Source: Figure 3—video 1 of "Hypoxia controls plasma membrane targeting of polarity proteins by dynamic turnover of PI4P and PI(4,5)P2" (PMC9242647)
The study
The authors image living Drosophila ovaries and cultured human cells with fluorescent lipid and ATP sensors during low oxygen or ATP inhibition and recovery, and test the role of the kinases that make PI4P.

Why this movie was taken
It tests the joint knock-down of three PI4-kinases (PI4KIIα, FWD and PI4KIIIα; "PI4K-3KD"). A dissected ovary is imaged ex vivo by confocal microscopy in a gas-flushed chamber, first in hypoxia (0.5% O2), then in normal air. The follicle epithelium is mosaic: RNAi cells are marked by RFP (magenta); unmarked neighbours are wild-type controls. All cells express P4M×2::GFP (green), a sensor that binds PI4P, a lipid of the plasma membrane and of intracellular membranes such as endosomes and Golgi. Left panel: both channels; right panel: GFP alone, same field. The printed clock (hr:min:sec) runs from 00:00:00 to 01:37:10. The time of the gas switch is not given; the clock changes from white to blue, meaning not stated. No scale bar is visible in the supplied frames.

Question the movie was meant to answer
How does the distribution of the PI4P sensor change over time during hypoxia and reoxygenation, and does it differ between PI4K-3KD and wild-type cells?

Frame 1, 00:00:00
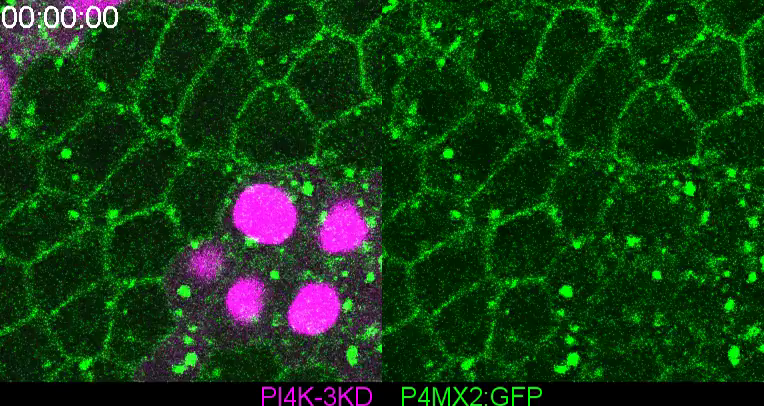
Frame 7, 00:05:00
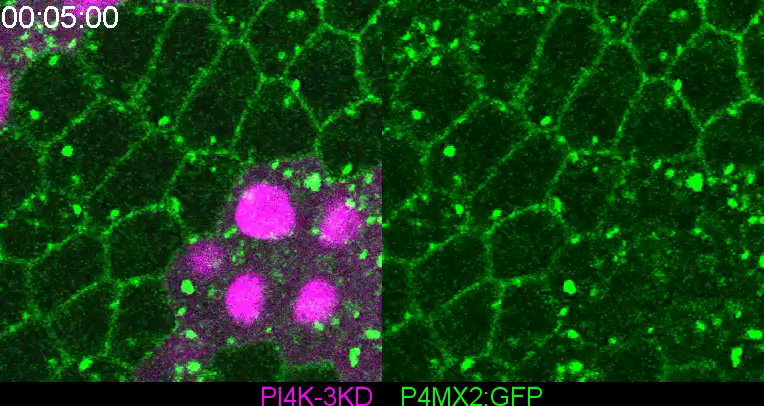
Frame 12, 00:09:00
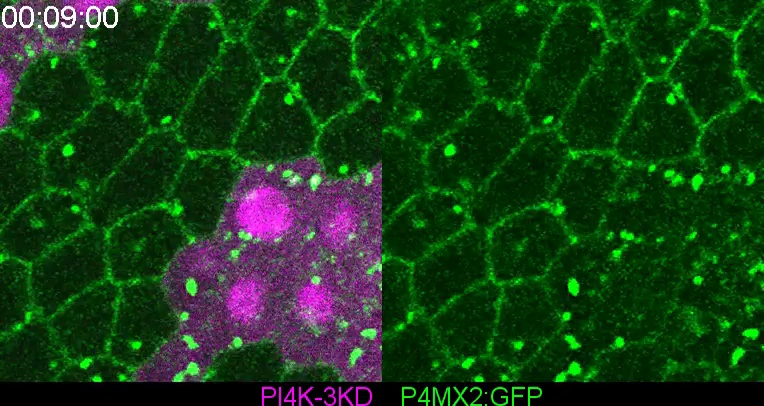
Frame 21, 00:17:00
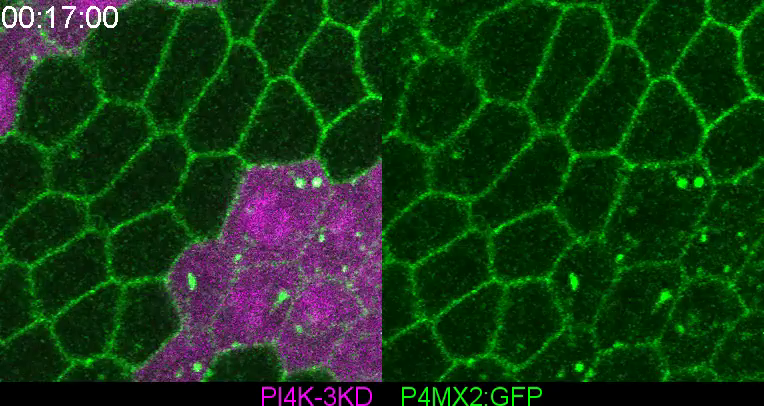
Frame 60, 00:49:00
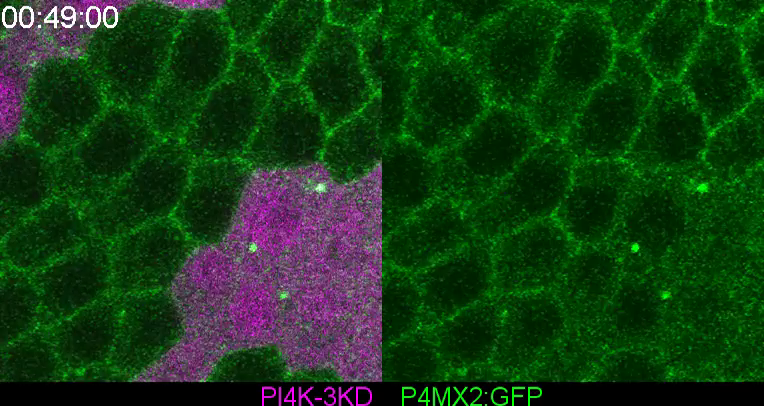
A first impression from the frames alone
Three energy-dependent processes fail in one order and recover in the reverse order. Seen: nuclear RFP starts leaking at about 3-5 min, puncta fade at about 10-14 min, and surface PI4P fails last (about 28-33 min in knock-down, 49-65 min in wild type). On recovery, wild-type borders return first (about 70 min), then puncta (about 72 min; about 73-74 min in the clone), and nuclear RFP last (from about 75-76 min). In late knock-down cells, such as the edge cell and the one beyond it, puncta are back while RFP is still cytoplasmic. Inference: this fits a ladder of ATP thresholds, with nuclear import needing the most energy and surface PI4P synthesis the least. On that view surface PI4P is a protected pool, not merely a slow one. Pool size and turnover could mimic the order on the way down, but are less likely to produce the reverse order on the way up.

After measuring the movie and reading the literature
Low-oxygen cells lose and regain functions in order
In fly egg-chamber cells short of oxygen, a nuclear marker leaks out first, internal lipid spots fade next and the surface lipid signal goes last; on recovery the spots return before the marker in all six knock-down cells measured, but the full reverse order was not seen in any one cell of this movie.

The main limit comes first. No single cell in this movie can show the claimed three-step reversal: wild-type cells carry no RFP, and the clone's own borders give no usable recovery, which agrees with the authors' statement that PI4K-3KD cells do not regain surface PI4P. Nor was ATP measured here, so thresholds remain untested.

What is seen is still clear. Under low oxygen the clone's nuclear RFP is half-lost at 5-7 min, puncta at 11-16 min in five of six cells, and the surface signal at 30-42 min in those cells. One cell keeps a few puncta longer than its surface signal. Wild-type borders mostly last to 41-50 min.

On recovery, puncta return in the clone at about 74-76 min and RFP re-enters nuclei at 77-80 min. RFP is later in six of six cells at every threshold from 10 to 50%, and frames with puncta back and RFP still dispersed are easy to see. In wild type, borders precede puncta in nine of ten timed cells at a 30% threshold, but in only six of ten at 10%, so that gap is small here.

Other movies support the pairs better than the ladder. In three other P4M knock-downs, RFP follows puncta in 31 of 35 clone tiles, and wild-type borders lead puncta in 28 of 28. But RFP loss strictly precedes puncta loss in only 22 of 34 tiles, and the full surface-puncta-RFP order appears in only 14 of 27 clone tiles. With a PIP2 sensor in PI4K-3KD, surface and RFP have no consistent order (6 of 13).

A ladder of ATP needs is therefore possible but unproven. In its favour, HEK293 surface PI4P returns before a detectable ATP rise. Against it, the follicle-cell ATP sensor nears its floor by about 11 min, well before borders are half-lost here. Unless that sensor is blind at low ATP, late surface loss is slow decay. Sensor sharing also shapes timing: borders brighten as puncta fade and dim as they refill. Leak and re-entry rates could place RFP at both ends.

Most of this is in print. The source paper, the nearest paper I opened, states both PI4P orders, the priority of the surface pool, ATP affinities and a transfer model. Its figures show RFP dispersing and returning but none plots it, and keyword searches found no comment. What is left is the timing of nuclear RFP against PI4P puncta in knock-down cells: a modest new case, best tested with import and ATP reporters in wild-type cells.

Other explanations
1. Pure ATP-threshold ladder (import > endomembrane PI4P > surface PI4P): about 15%. For: approximate reversal; RFP after puncta in 6/6 cells and 31/35 tiles; HEK293 ATP data. Against: measured ATP near its floor long before surface loss; 14/27 tiles with the full order; RFP loss before puncta in only 22/34 tiles; the Km values the authors quote predict the opposite order for the PI4P pools.

2. Sensor redistribution plus different pool lifetimes and transport rates, with no threshold differences: about 20%. For: surface brightening as puncta fade; puncta return earlier in PI4KIIIα and rbo knock-down cells, which the paper also shows; import onset is inherently gradual. Against: does not by itself explain HEK293 surface recovery before detectable ATP.

3. Authors' transfer idea (endomembrane PI4P is sent first to the surface, so puncta fill later): not excluded; compatible with the mixed account for the two PI4P steps.

4. Artefact (focus, bleaching, drift, display, duplicates): about 5%. Outlines stay registered, signals return, duplicates last one frame, and the RFP lag survives all four thresholds. Saturated display limits onsets to about 1 min, which matters for the wild-type border-puncta gap.

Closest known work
PMC9242647 (opened; the source paper and the only paper opened) is nearest: same order of the two PI4P pools in both directions and the same priority reading. Left as new: only the timing of nuclear RFP against those pools. Seen in search results, title and abstract opening only: PMC4361876 (Ran-regulated pVHL trafficking in hypoxic cardiomyocytes; different cargo, no lipids), PMC7568574 (yeast compartments responding to ATP exhaustion and return; no import or PI4P order), PMC1215477 and PMC4403925 (Ran-driven transport; no energy order). That nuclear import needs energy is established knowledge. Searches in checks returned no paper timing import against phosphoinositides, but they cover only open titles and abstracts.

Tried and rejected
A registration call failed and a first per-cell analysis gave no output; both were redone. Border ridge in main-movie clone cells was rejected as a recovery measure (puncta and wild-type edges). The first tile analysis included those edges; it was repeated with clone-interior pixels and several thresholds, which gave a mixed full order (14 of 27). My first draft quoted a wild-type border-to-puncta lag of 1.2 min and called it settled; it is 1.5 min at 30% and shrinks to 0.3 min at 10%. 'Puncta' in the PIP2 movie were not used for PI4P. The first reader's claim that the same cells show the whole reversal was rejected.

